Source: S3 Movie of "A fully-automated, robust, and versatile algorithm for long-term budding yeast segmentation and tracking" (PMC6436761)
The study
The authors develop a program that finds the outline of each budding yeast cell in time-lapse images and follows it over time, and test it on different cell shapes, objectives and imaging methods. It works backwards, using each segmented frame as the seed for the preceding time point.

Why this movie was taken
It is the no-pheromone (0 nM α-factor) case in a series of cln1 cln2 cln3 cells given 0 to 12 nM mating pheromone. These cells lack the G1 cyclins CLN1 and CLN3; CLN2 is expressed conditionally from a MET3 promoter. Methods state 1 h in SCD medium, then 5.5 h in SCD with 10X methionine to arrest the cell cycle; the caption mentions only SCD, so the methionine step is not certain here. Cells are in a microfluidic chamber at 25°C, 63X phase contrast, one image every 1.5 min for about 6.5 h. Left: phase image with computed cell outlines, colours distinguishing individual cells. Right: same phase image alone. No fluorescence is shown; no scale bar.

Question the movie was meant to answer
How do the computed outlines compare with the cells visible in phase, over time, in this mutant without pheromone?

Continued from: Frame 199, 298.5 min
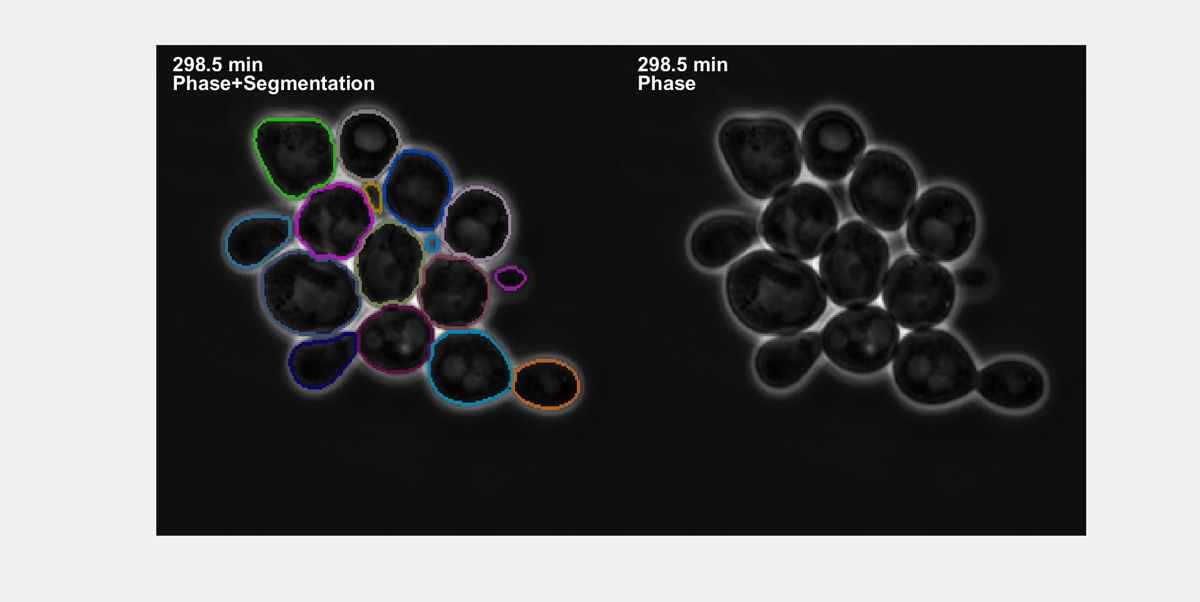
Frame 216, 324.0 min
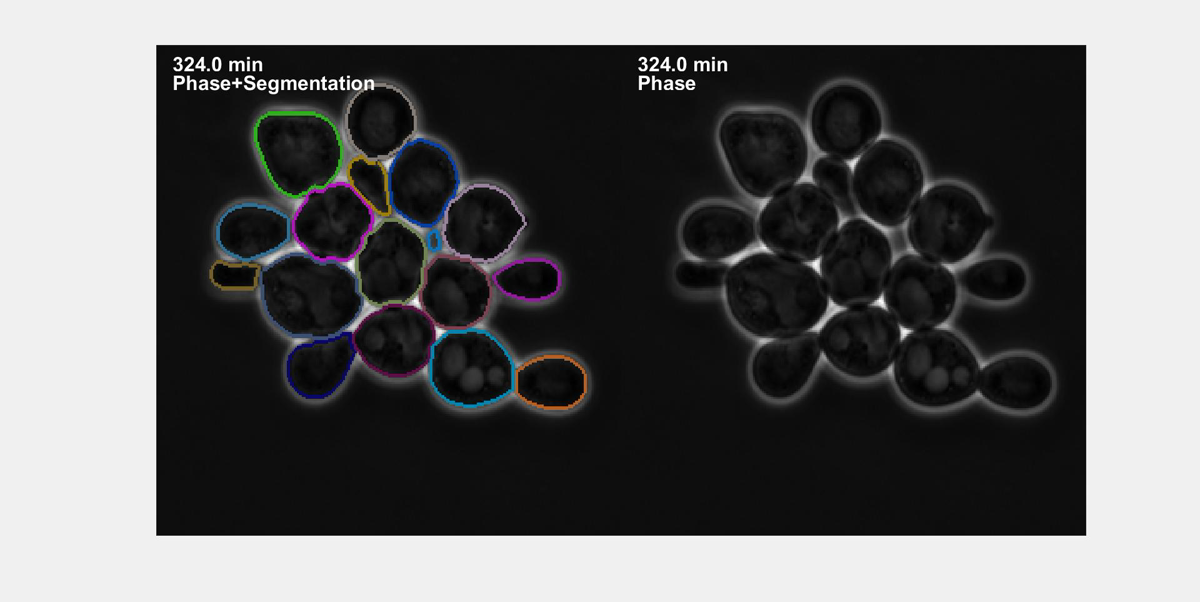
The largest cell, at lower left, now appears to pass Start too. A tiny outline on its free side at 303 min becomes a dark, elongated bud by about 315 min and keeps lengthening. Its neck is unresolved and another bud lies close by, so this parentage is probable. The upper-right cell follows: it draws out a corner by 319.5 min and carries a small knob by 324 min, as expected when Cdc42 focuses secretion before a bud. With so many cells budding, lasting arrest looks unlikely. Staggered timing would fit Cln2 hovering near a threshold: in other work on cells of this genotype, a marginal Cln2 pulse released some cells and left others blocked (PMC2797597). CLN2 itself is not visible here.

The right-hand cell's bud roughly doubles in length and tapers toward its mother, confirming the pairing. The bud beneath the top cell also grows, and that cell moves farther outward. In the lowest cell, two pale bodies give way to one by 303 min, which becomes lobed and then several round ones by about 318 min, suggesting vacuole fusion and fission, although focus could contribute.

The outlines follow the larger buds but still merge the new knob with its mother; the tiny gap contour hardly grows.

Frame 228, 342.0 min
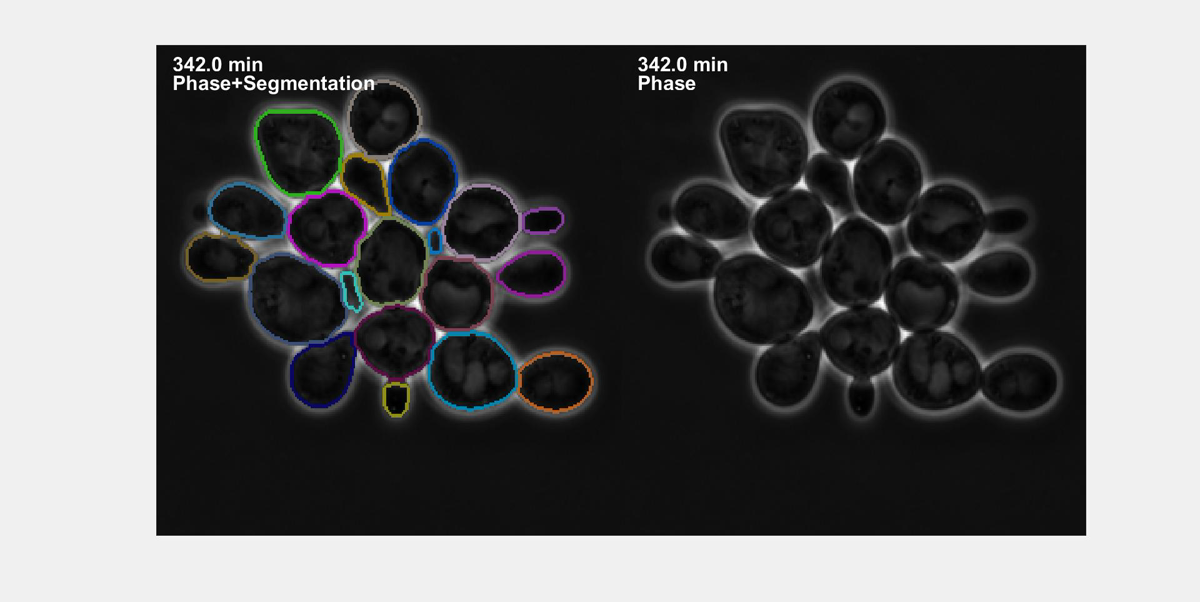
The cluster is now putting most of its growth into buds, so further passages through Start weigh against a tight CLN2 block. The cell immediately left of the lowest mother draws out a point by 327 min, has a nub at 330 min and carries a lengthening bud afterwards. If the teardrop-shaped bud beside it is its earlier one, this mother has probably finished a cycle in roughly 100 min. The upper-right cell's knob becomes a slender bud that mainly lengthens, as in tip growth, while the lower-left cell's bud also widens to nearly twice its former breadth, as polarity relaxes.

Between 339 and 342 min, the lower-left cell and its bud shift outward, and the bud-derived body above swings away. Growth pressure may have overcome adhesion or a weakened septum. A narrow body appears in the opened gap; it may be a previously hidden bud, but its mother is unclear.

A dim spot at that swinging body's free end may be another bud, which the outlines omit.

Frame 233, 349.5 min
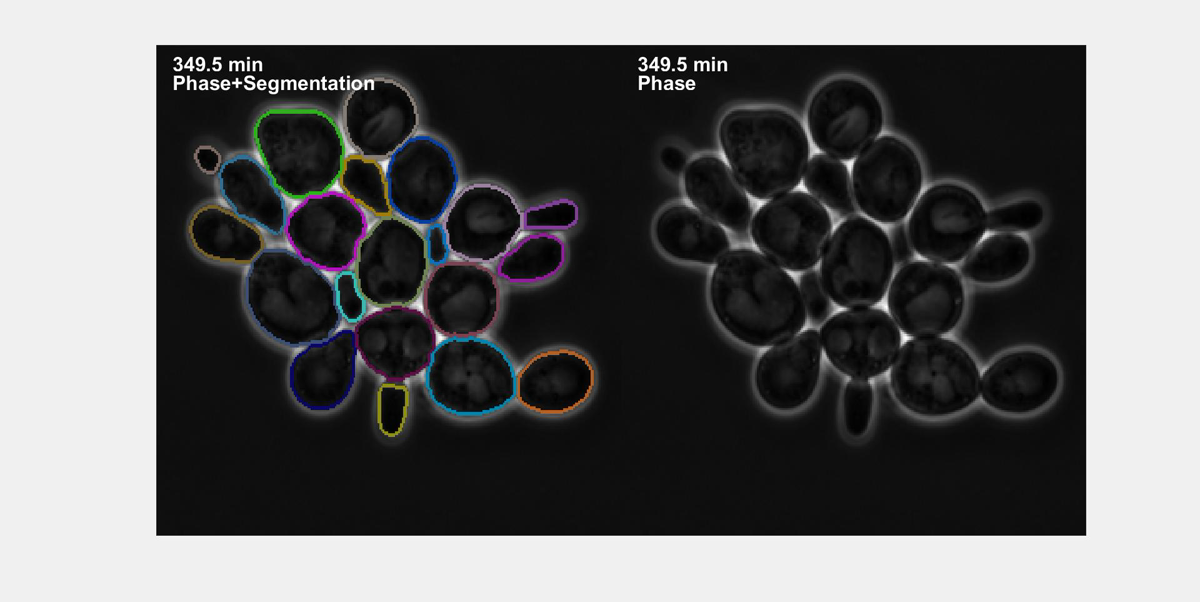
A bud-derived cell at the upper left now appears to be budding itself, which argues further against a tight CLN2 block. Between 343.5 and 345 min it pivots sharply around its inner end, and the dim spot at its free end moves with it and clears as a small bud. Budding normally follows completed division, so the pivot probably reflects a weakened septum under crowding. This daughter is much smaller than the cells that stalled, so Cln2 supply probably matters more than size; Ace2's known daughter delay through CLN3 repression cannot operate here.

The bud of the cell left of the lowest mother lengthens by about half while barely widening, and the slender upper-right bud also lengthens, as in tip growth. The bud next to the slender one swings inward around 348 min, perhaps pushed or freed.

The tiny right-hand gap body also lengthens by about half, so I was probably wrong to doubt that it was a bud. The outlines add the daughter's bud only from 345 min.

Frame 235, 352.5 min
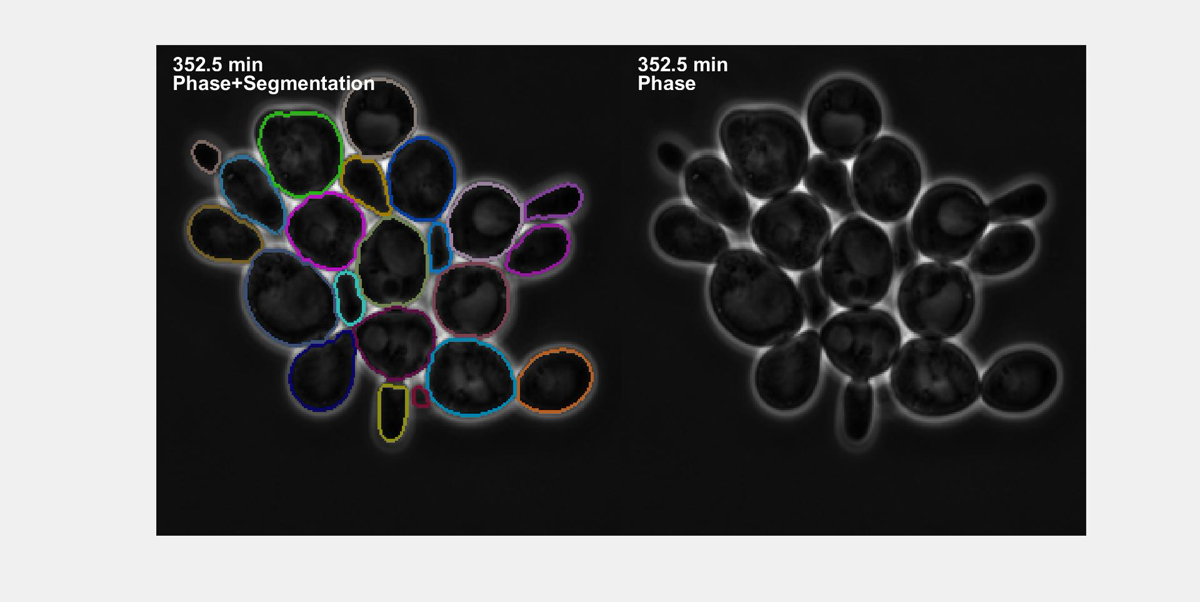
The lowest mother may be starting a second bud, as expected if she has finished the cycle begun about 90 minutes ago and passed Start again. A tiny outline appears on her cortex at 351 min, in the crevice beside the neighbouring slim bud and on the side away from her large first bud. Phase shows only a faint feature there, so an incipient bud is probable but unproven. If it enlarges, CLN2 supported two rounds in this cell, which argues against tight repression.

On the right flank, the right-hand mother moves outward by about an eighth of her diameter, widening the gap beside the central cell. The upper-right cell above her hardly moves but turns in place, and her slender bud tilts with her, suggesting they rotate as a still-attached pair. The gap bud lengthens by about a quarter and may be helping to push the cells apart, although the opening gap could also expose more of it. The slim bud of the cell left of the lowest mother lengthens by roughly 10% with little widening, consistent with continued tip growth.

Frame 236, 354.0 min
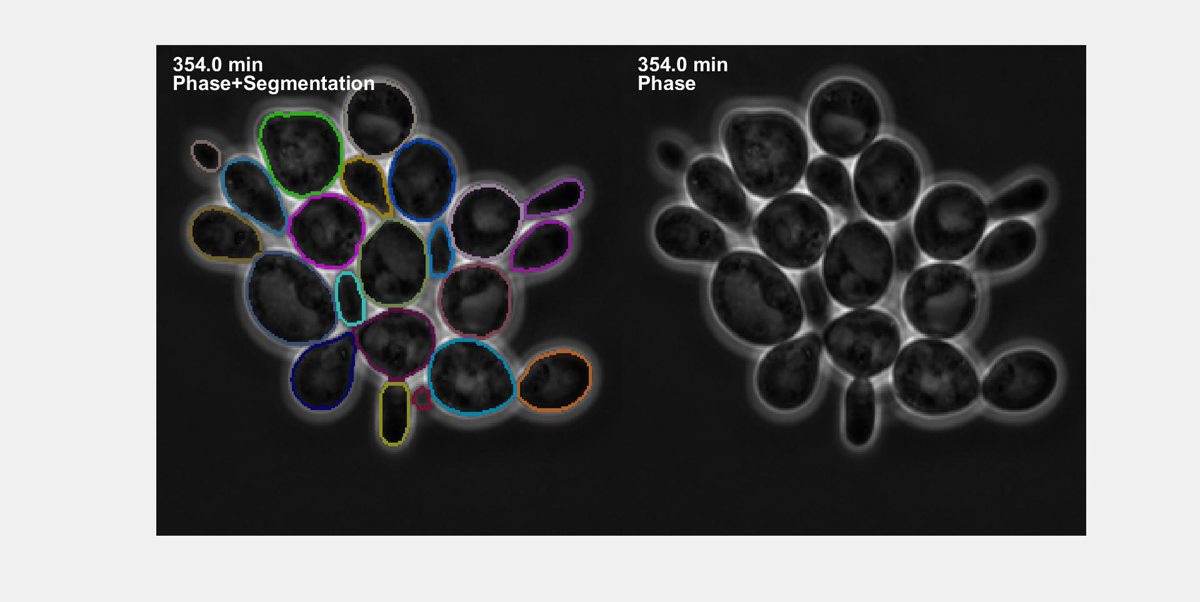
The cluster shows no clear growth step, division or new bud in these 1.5 minutes, as expected when one interval adds only a sliver of wall. The cells' outer halos broaden and double while their dark bodies narrow slightly and gaps between them look wider, most likely a focus change like the one at 117 min, so the wider gaps should not be read as separation or water loss.

The probable vacuoles fit this: the lower-left cell's pale region becomes far more distinct, and a dark round body in the central cell turns pale in place, which is more likely reversed phase contrast than rapid remodelling.

The slim bud's free end reaches slightly farther out, against the general narrowing, so continued tip growth is plausible but within the focus uncertainty. The tiny outline beside the lowest mother persists, yet no distinct body has appeared there in phase, so a second bud, and its parentage, remain unproven.

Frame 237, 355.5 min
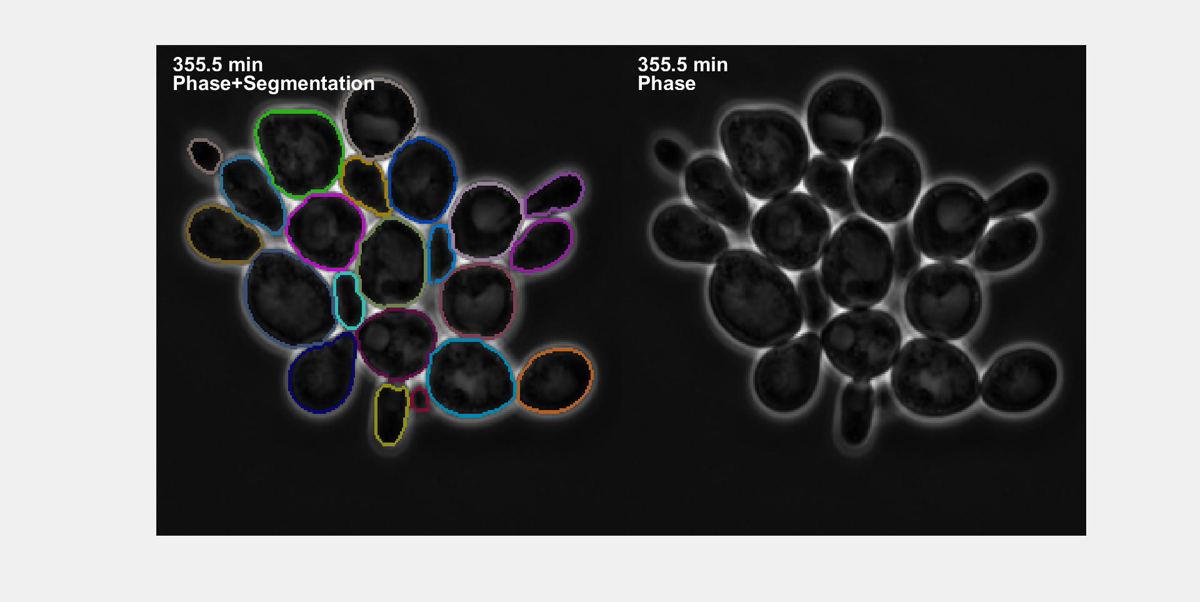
The small body beside the lowest mother now looks like a real bud: the crevice that held only a faint feature contains a small dark body in phase, matching the tiny outline. Focus, rather than 1.5 minutes of growth, probably explains its sudden clarity. Its neck is hidden, so it could belong to the lowest mother or the cell to her left, and a second round in the lowest mother remains likely but unproven.

The neighbouring slim bud swings its free end away from this body while its base stays by its mother. The new bud may be pushing it, or the neck may simply be bending as the crowded cluster shifts.

Elsewhere the cells show no clear growth or division. Their bodies widen together as the doubled halos narrow, and the central cell's pale round body darkens again in place, supporting a reversible focus change at 354 min rather than water loss or vacuole remodelling. The wider outlines are therefore not evidence of growth.

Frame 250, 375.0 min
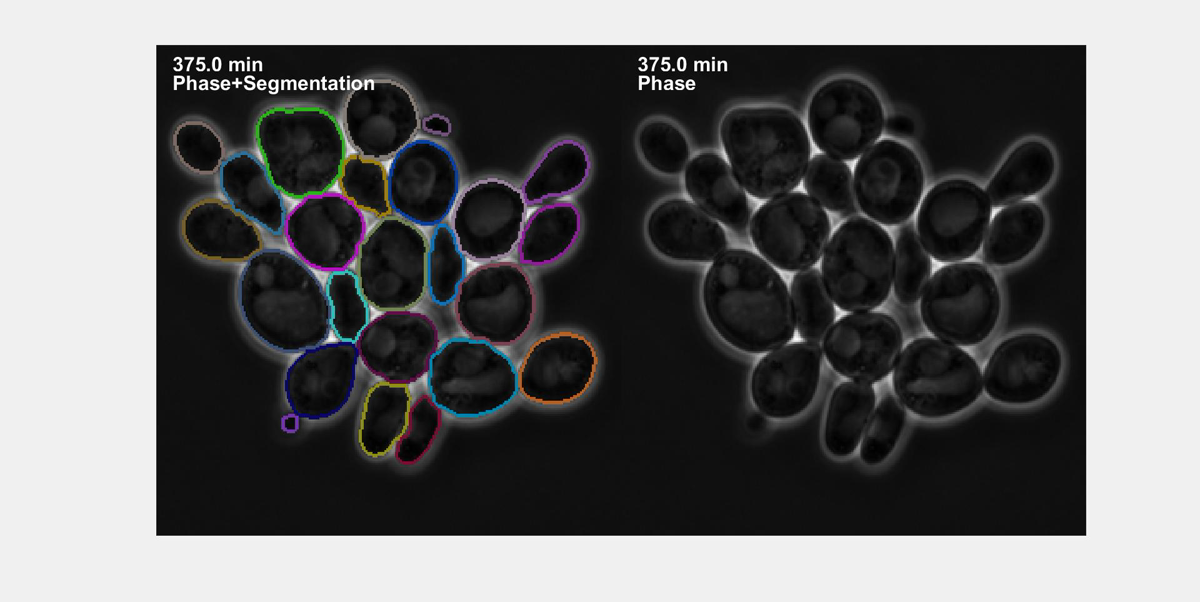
The cluster keeps passing Start, so lasting arrest now looks very unlikely. The crevice bud grows fastest, extending outward until it nearly matches the slim bud's length by 375 min. Its base stays against the lowest mother's flank, which favours a second round in her, although no neck is resolved.

Two small bodies join it: one beside the top cell by 369 min, the other at the teardrop-shaped cell's blunt end, dim at 369 min and clearer by 372 min. If the latter is a bud, the teardrop cell has divided from its mother and committed itself, about 135 min after it first emerged. Its position opposite the tapered, probable birth end would be atypical of axial haploid budding, but several earlier daughters here also budded at their free ends, and some laboratory strains lose the axial pattern.

The slim bud lengthens by about a quarter and widens by a third, and the upper-right bud mainly widens and becomes club-shaped, while the upper-left daughter's bud swells in all directions. This fits Clb-Cdc28 dispersing polarised growth. Large mothers barely grow, consistent with secretion directed into buds. The outlines pick up the teardrop cell's faint body slightly late.

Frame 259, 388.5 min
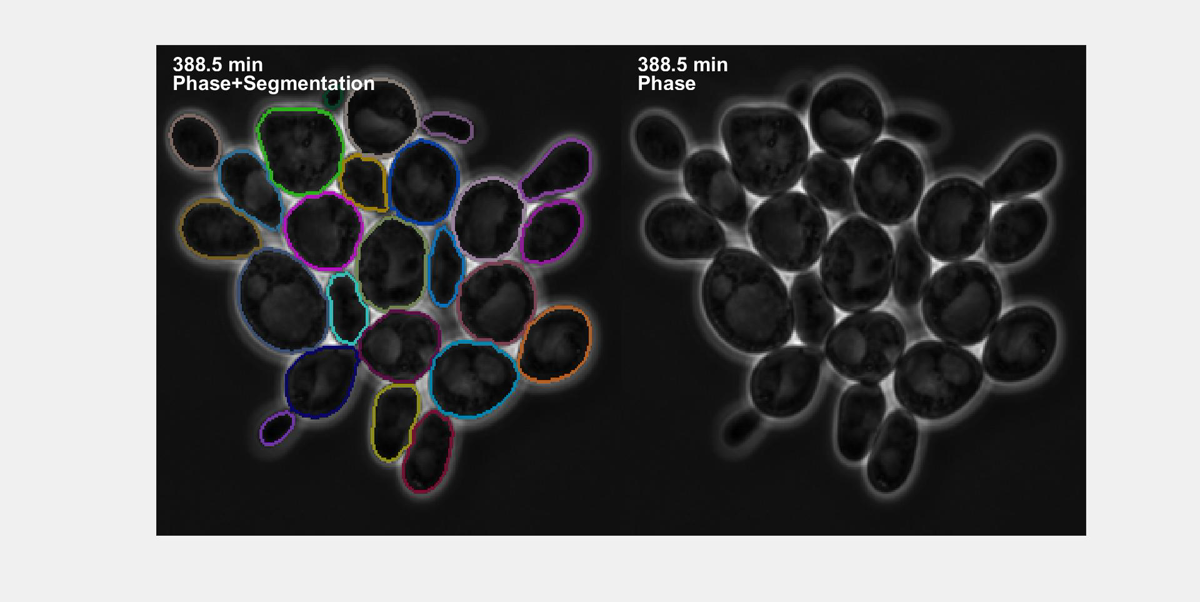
The lowest mother has probably divided and is now feeding a second bud, so she likely passed Start twice. Her large first bud pivots around their contact, mostly before about 384 min, then settles. That suggests a weakened septum, although crowding could also push it. The crevice bud lengthens by only about an eighth but widens by more than a third and outgrows the slim bud, whose size hardly changes, as expected when tip growth gives way to all-round growth. It remains against her flank, though no neck is resolved.

The body at the teardrop cell's blunt end more than doubles in length and stays attached, so it is very probably a bud. The top cell's bud also nearly doubles in length while staying narrow, as in Cdc42-directed tip growth. A dim body, outlined by 382.5 min between the top and upper-left cells, may be another bud of unclear parentage.

The lowest mother's probable vacuole splits into round lobes by 382.5 min, which later look less separate, though focus contributes. With budding this widespread, the long pause looks like delay or leaky repression rather than lasting G1 arrest. The outlines follow the growing buds well.

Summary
Budding yeast pass Start when Cln-Cdc28 triggers G1/S genes and polarised secretion, so growth shifts from mother to bud. Here, without CLN1 and CLN3, Start depends on MET3-driven CLN2. Initially (1.5 min), three of four large cells carried small buds; the lowest budded by 15 min. The right-hand mother and her first bud both budded again around 85-90 min, giving ten bodies, and that daughter visibly separated from her own bud at 151.5 min.

From about 100 to 230 min no clear new bud appeared, while most cells enlarged. This fits G1 delay after methionine repressed CLN2, as reported for this genotype (PMC2797597), but neither methionine nor CLN2 is visible. Budding also gave way to enlargement in the 3 nM movie of the same series. The pause here ended unevenly: one cell budded by 232.5 min, another by 238.5, the lowest by about 259 and the largest probably by 315. Later buds often began slender and then widened, as expected when tip growth gives way to all-round growth. The lowest mother probably started a second bud around 351 min. By 388.5 min 25 bodies were outlined, so the cells were delayed, not permanently arrested.

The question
Partly. The outlines follow large and medium cells closely by eye throughout, including irregular shapes and crowded neighbours (118.5, 264 and 388.5 min), and generally keep identities through growth and pivoting. They are weakest at emerging or dim buds: the lowest cell's first bud was merged with its mother until about 21 min, its next bud's tip was merged until about 258 min, and the upper-left extension, visible from about 140 min, was omitted until about 171 min. During focus shifts they tightened, cutting outlined areas by about 13-29% at 117 min and less at 354 min, falsely suggesting lost volume. Because tracking runs backwards, late outlines mean that the trace dropped small buds before reaching their true emergence. Without hand-drawn contours or a neck marker, accuracy and parentage cannot be fully measured.

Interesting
First, cells left the pause at different times, and the largest was among the later ones, whereas a much smaller upper-left daughter budded by about 345 min. Size alone therefore seems insufficient; uneven leaky CLN2 near a threshold could explain it, since a marginal Cln2 pulse releases only some cells of this genotype (PMC2797597). The staggering is clear, its cause uncertain. Image a MET3-promoter reporter and a Whi5 fluorescent fusion while controlling methionine.

Second, buds after the pause were longer and narrower than the early ovoid ones: at the same outlined size, early buds were 1.1-1.3 times longer than wide and later ones mostly 1.6-2.1 times. Weak Cln2 might delay Clb-Cdc28 activation and prolong tip growth, but continuous high Cln also elongates yeast (PMC2797597), and large mother size or crowding could contribute. The shape difference is clear, the mechanism speculative. Titrate CLN2 and follow a Clb2 reporter with a septin marker.

Third, the upper-left cell grew a tapered, neckless extension between about 140 and 200 min, later blunted, without pheromone. Residual Cdc42 polarity or weak basal Ste5 signalling released by low Cln2 are possible. I am moderately sure of the extension, unsure of its cause. Test with a Cdc42-GTP sensor, a FUS1 reporter and ste5 deletion.

